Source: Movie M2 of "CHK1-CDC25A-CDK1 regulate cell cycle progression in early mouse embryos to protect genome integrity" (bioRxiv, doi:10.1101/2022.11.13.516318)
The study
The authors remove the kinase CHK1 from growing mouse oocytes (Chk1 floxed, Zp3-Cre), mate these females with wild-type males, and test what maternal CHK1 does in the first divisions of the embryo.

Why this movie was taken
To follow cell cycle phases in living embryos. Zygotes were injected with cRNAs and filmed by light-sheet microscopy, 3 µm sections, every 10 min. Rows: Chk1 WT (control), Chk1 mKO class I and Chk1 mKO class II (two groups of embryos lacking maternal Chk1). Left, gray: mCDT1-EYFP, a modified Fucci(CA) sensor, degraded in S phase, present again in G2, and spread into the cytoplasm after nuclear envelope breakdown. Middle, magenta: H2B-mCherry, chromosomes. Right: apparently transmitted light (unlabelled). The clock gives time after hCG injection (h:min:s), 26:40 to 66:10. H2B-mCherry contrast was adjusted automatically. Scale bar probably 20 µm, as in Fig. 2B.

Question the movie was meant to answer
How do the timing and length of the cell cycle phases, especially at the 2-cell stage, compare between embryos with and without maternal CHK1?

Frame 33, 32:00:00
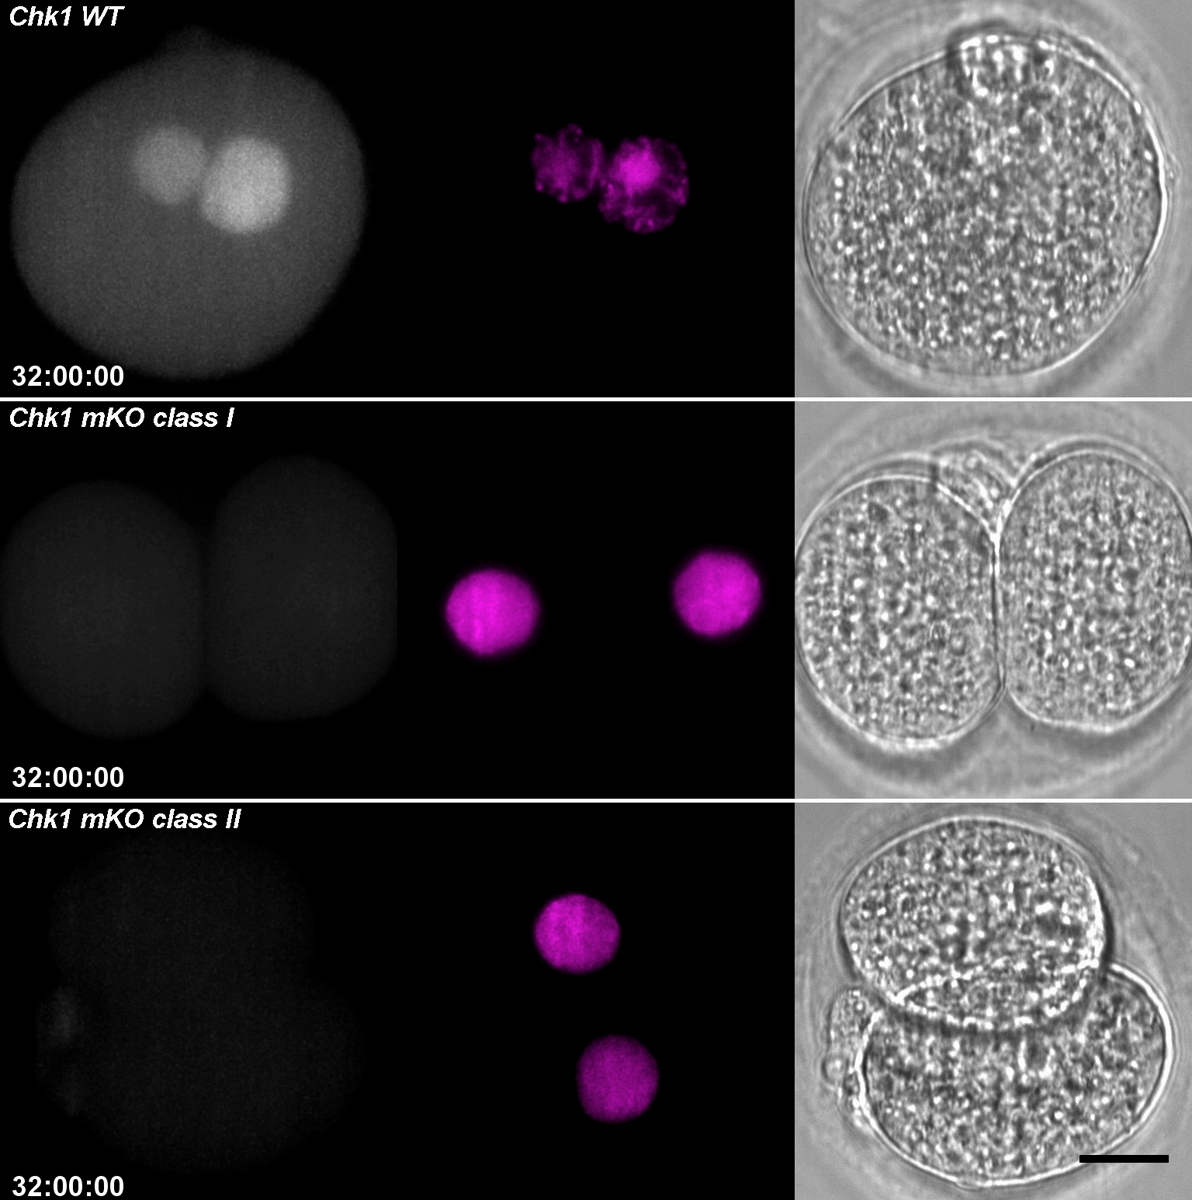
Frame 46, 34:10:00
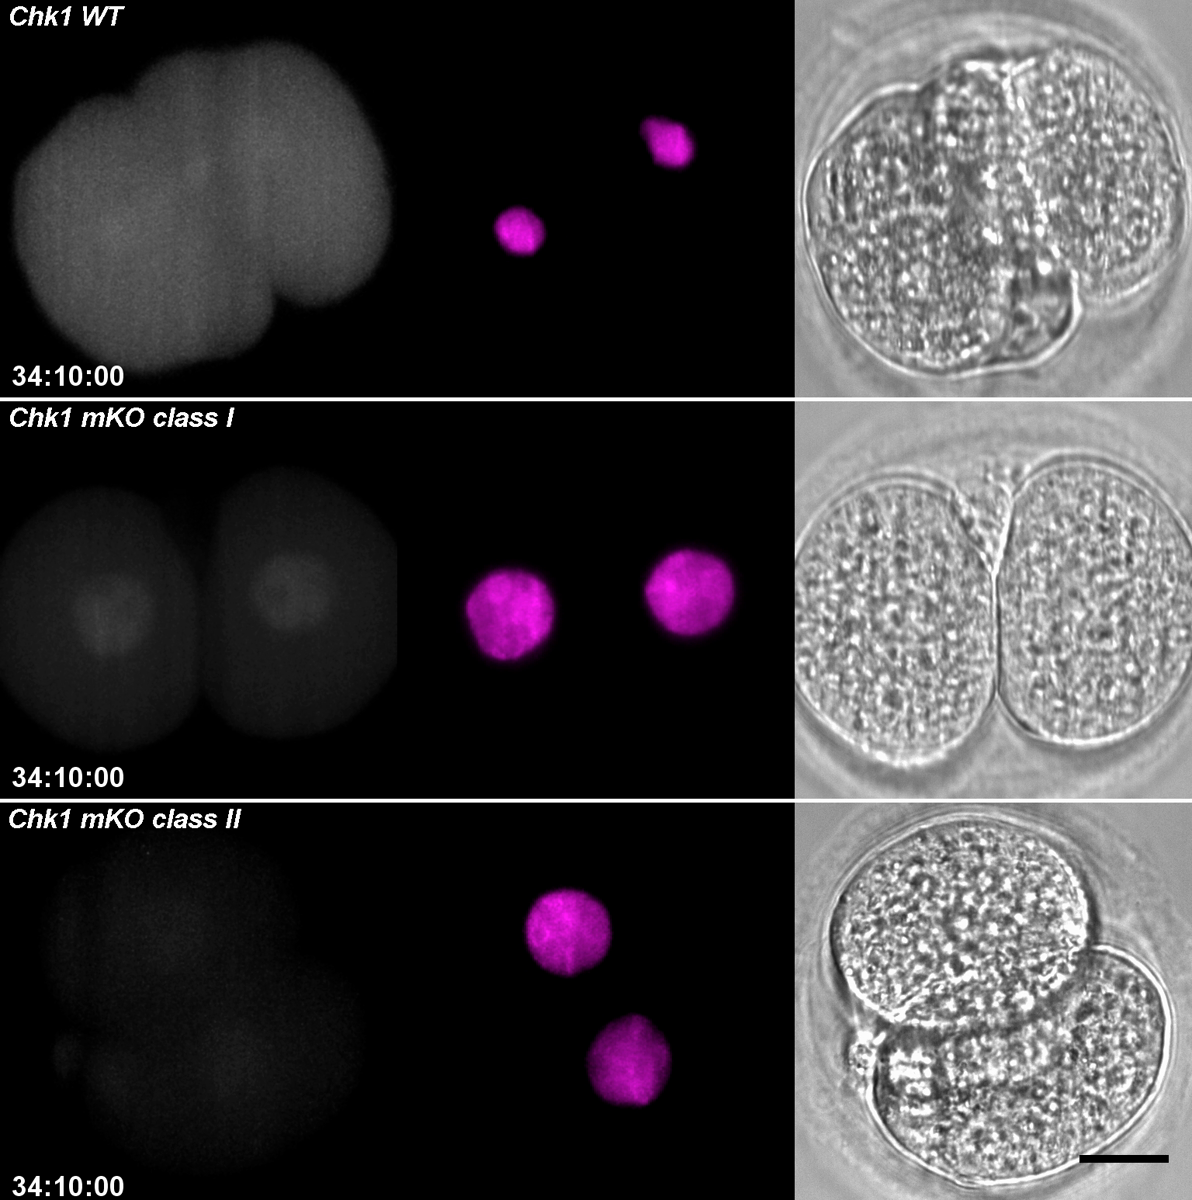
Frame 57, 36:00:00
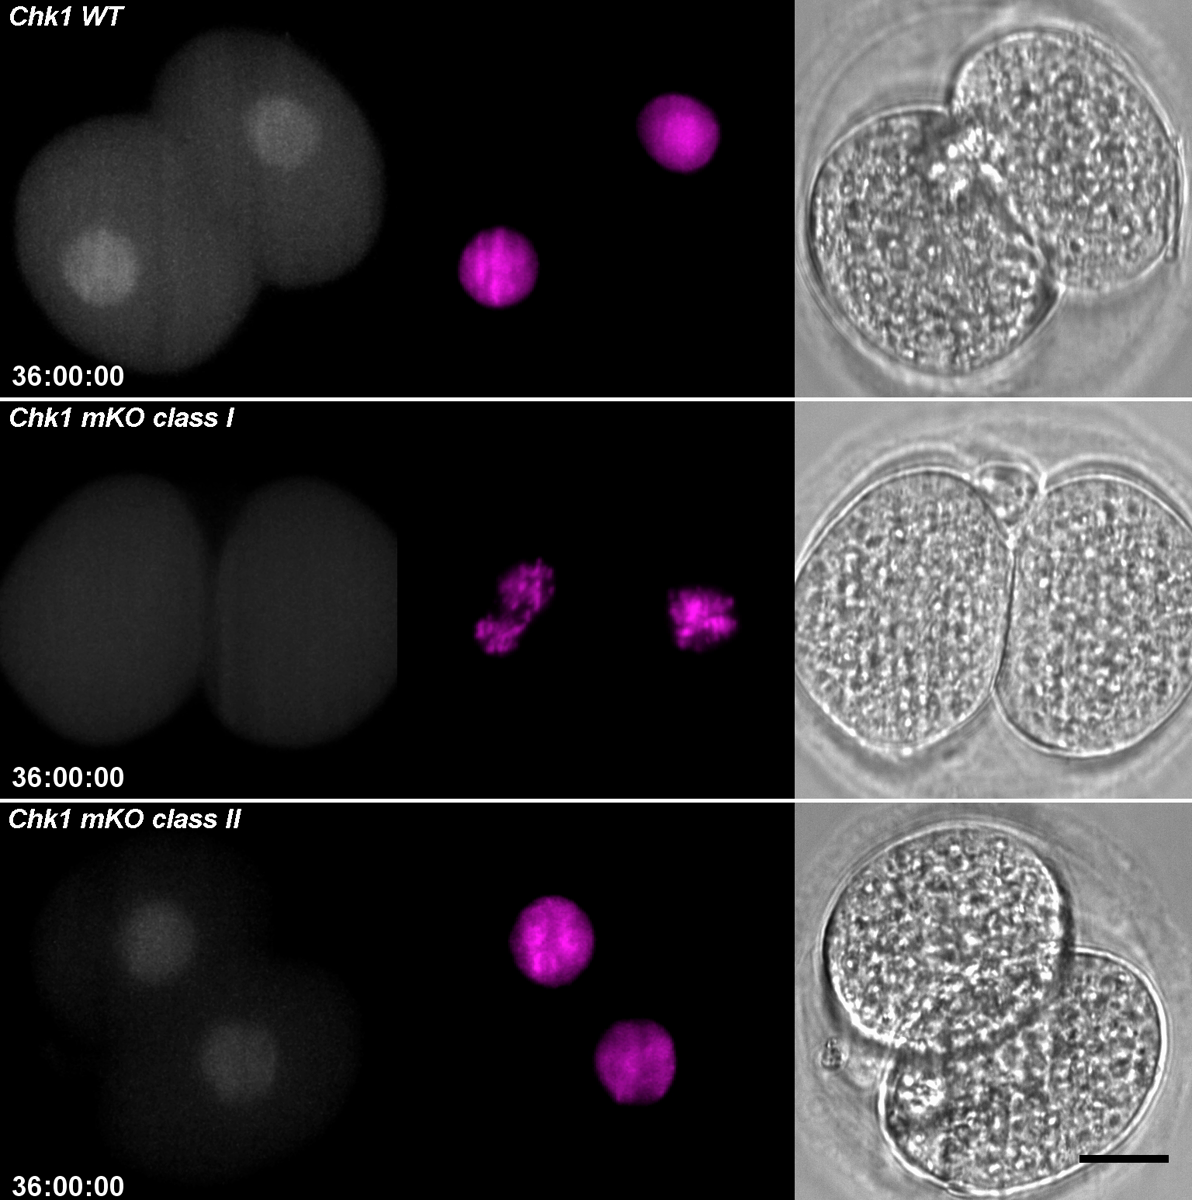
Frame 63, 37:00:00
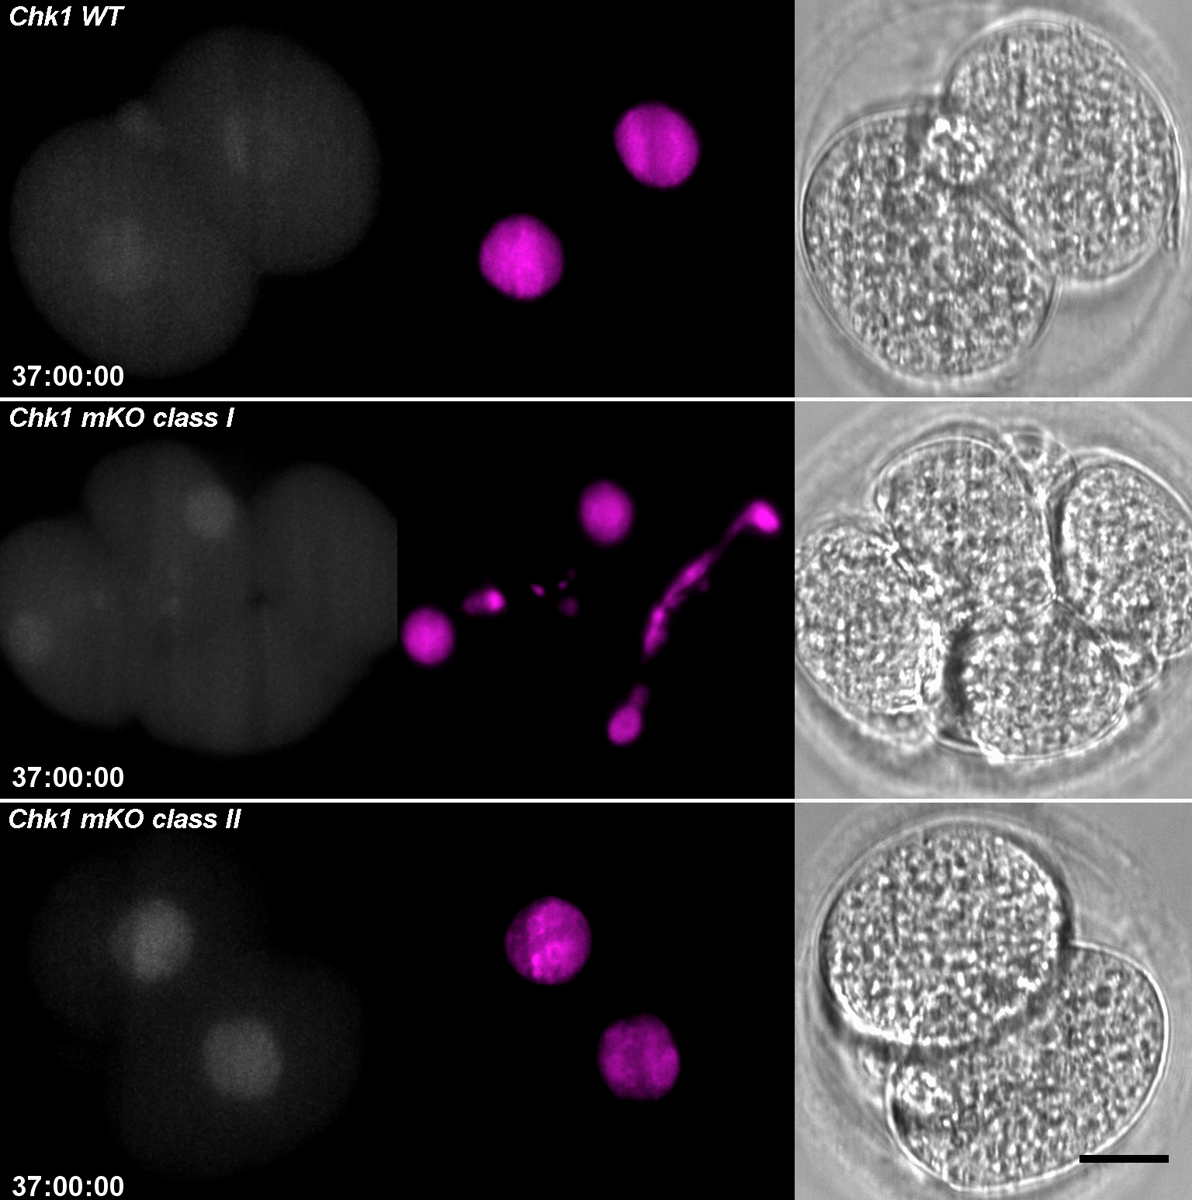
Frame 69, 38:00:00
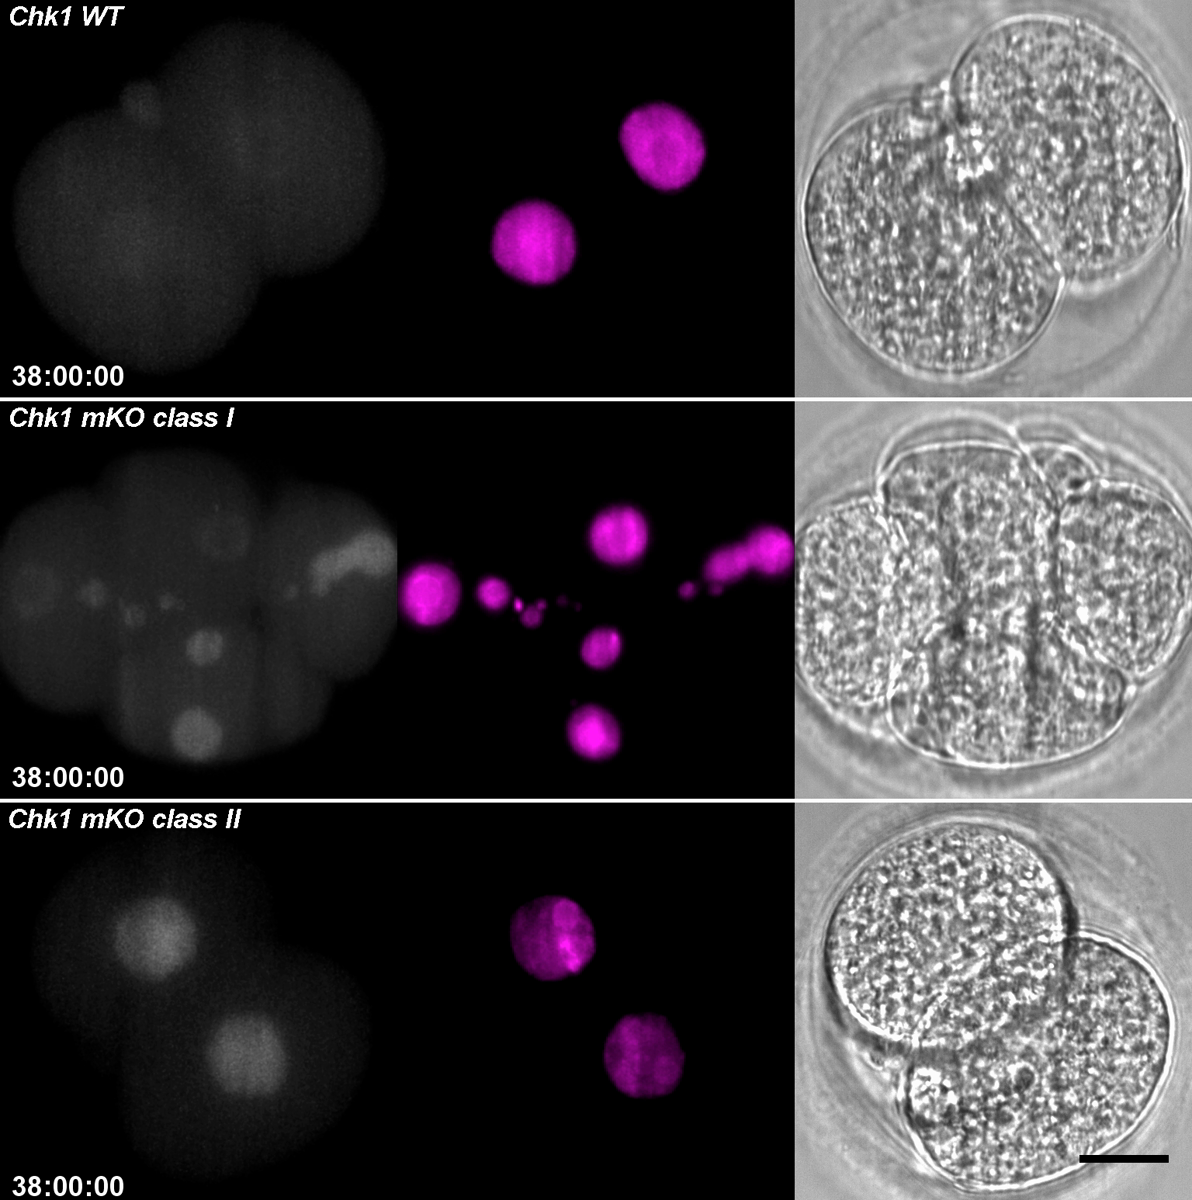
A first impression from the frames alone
The G2 reporter returns before a mitosis whose chromosomes cannot separate. Frames: nuclear mCDT1-EYFP reappears at about 33:00 after only 2.5-3 h of S phase (5-6 h in the control), and mitosis starts at 34:30. Both anaphases then leave chromatin between the poles; in the later one much of the H2B-mCherry lies along the bridge. Known: this Cdt1 fragment is destroyed only where PCNA is loaded on DNA. Inference: either replication really ended and the bridges are catenated or recombining DNA, or sparse late replication continues below the level needed to clear the reporter, so apparent G2 includes hidden S phase. Bridging in both blastomeres argues for a whole-embryo cause such as premature CDK1 activation rather than one unlucky chromosome.

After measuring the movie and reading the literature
Early G2 signal, then tangled chromosome separation
In one mouse embryo lacking the mother's CHK1, both cells (2 of 2) show the "DNA copying finished" signal for about two hours, divide far too early and leave chromatin stretched between the poles; the source paper already measures this and itself says that copying may not have been complete, and whether unfinished copying causes the bridges is untested.

First, what could not be tested: no movie shows DNA synthesis, so whether replication continues after the sensor returns is open. EdU or PCNA in class I nuclei at 33:00-34:30 would decide; the figures I opened contain no such data, and I had no calls left for Figs 1, 3, 4, 6, S1, S6 or the supplementary PDF.

The observation is real in the one class I embryo that carries the sensor. In 2 of 2 nuclei the sensor peaks at about 30:00, bottoms at 32:10-32:30, rises clearly from 32:50 and disperses by 34:30 as chromosomes condense. That gives S phase of about 2.3-2.7 h and G2 of about 2 h. The control has about 3.5 h between peak and minimum; the first reader's 5-6 h fits only a later threshold. Peaks are saturated, so starts are uncertain by about 20 min.

Both anaphases (2 of 2) leave chromatin between the poles, about 0.16-0.24 of the H2B in the left cell and 0.36-0.47 in the right; this measure lacks a WT value. By eye 2 of 2 WT anaphases are clean. Condensation to anaphase takes 90-120 min, against 30-40 min in WT. M5's class I embryo repeats both features, 2 of 2. M6 is a set of chosen error examples and includes mild ones.

The best-supported cause is premature CDK1 activation, by the paper's data: 9 of 9 class I embryos have errors, RO3306 lowers fragmentation, and forced early mitosis in WT causes errors in 66% of 35 embryos. Three results speak against short G2 as the whole story. Class II has normal G2 yet 3 of 4 embryos have errors. WEE/MYT-inhibited embryos had hours of G2 and still failed. In M3, delay did not bring clean segregation in the mKO2 embryo, though that experiment is confounded. I therefore put it at about 70%.

The nature of the bridges is undecided. Sensor recovery is at least as steep as in the other rows, which argues weakly against residual degradation; most WT embryos at 44 h are EdU-negative and forced mitosis still fails, so hidden S phase is not required. Catenanes, recombination joints and breaks remain.

Nothing observed here is new. The paper shows this embryo, counts the bridges, and its Discussion says that entry after the main S period "does not necessarily mean they completed replication". Outside it, the nearest paper I opened is Lemmens 2018. I score it low.

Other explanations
Contributors may overlap, so the figures do not sum to 100%.
(1) Hidden sparse replication after sensor return: about 30%. The deciding test (EdU/PCNA in the window) was not done by anyone here. For: the Discussion says replication may not be complete; WT nuclei at 41 h show sparse EdU foci (Fig. S3F). Against: the class I sensor returns at least as steeply as elsewhere (nucleus minus cytoplasm +13 and +10 units in 6 frames; class II +6 and +10; WT +4 and +5; not normalised to expression, so weak). Fig. S3E and S3G agree in WT (about 5 of 12 sensor S-ends at or after 40 h, read by eye; 44% of 71 EdU-positive at 41 h), so no lag of the sensor is shown. At 44 h 92% of WT embryos are EdU-negative, yet forced mitosis fails, so hidden S phase is not necessary.
(2) Replicated but catenated or recombining DNA: about 35%. Fits the WEE/MYT result; no marker was stained.
(3) Unrepaired breaks or fork damage from CHK1 loss, independent of G2 length: about 35%. For: class II errors in 3 of 4 with normal G2; more γH2AX foci in class II (Fig. S2I). Against: the RO3306 rescue; γH2AX on class I 3-4-cell chromatin may follow the bridges.
(4) Attachment or checkpoint failure: about 20%. For: no tight plate, long mitosis; PMC7574881 (listing only). Against: anaphase is late, not early, and long threads suggest DNA linkage.
(5) Display or projection artefact: <3%. Bridges persist over frames and end as micronuclei; also in M5.

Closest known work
Nearest: the source preprint itself (opened): same embryo, sensor, bridges, and the same caveat about unfinished replication. Left as new after it: only a per-embryo link between sensor return and bridge severity, in one embryo, which has no causal weight. 
Nearest other paper opened: PMC6039720, Lemmens 2018 (passages): CHK1 inhibition activates mitotic kinases while PCNA foci persist. Same: mitotic kinases uncoupled from replication. Differs: cell lines; no Cdt1 sensor return followed by bridges in the passages read. 
PMC9226383, Mocanu 2022 (opened, passages): under mild replication stress DNA synthesis runs through G2 into mitosis. Differs: human cells under aphidicolin. It also reports that RO3306 interferes with G2 DNA synthesis, a caution for RO3306 rescues. 
PMC7574881, CHK1 in the first cleavage of mouse embryos, and PMC8722392, maternal Smc3 loss: search listings only, not opened. Palmerola 2022: cited by the source; not found and not opened.

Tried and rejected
Artefact from scaling or saturation: rejected for the presence of bridges, not for their exact share. Slow sensor recovery as a mark of residual degradation: came out against it, but the test is weak. EdU outlasting the sensor in WT: not shown, the two plots agree within sampling. Rescue by time in M3: not seen in mKO2, mKO1 does not divide in the frames viewed; confounded, so it decides nothing. "Both blastomeres, so a whole-embryo cause": 2 of 2 in M2 and 2 of 2 in M5, but severity is unequal (left cell mild, right cell heavy in M2) and M6 includes mild cases, so the argument is weak; two embryos chosen as representative cannot exclude independent errors. Short S phase as the cause: class II has a similar S phase here (about 2.7 h) and far milder errors in this movie.

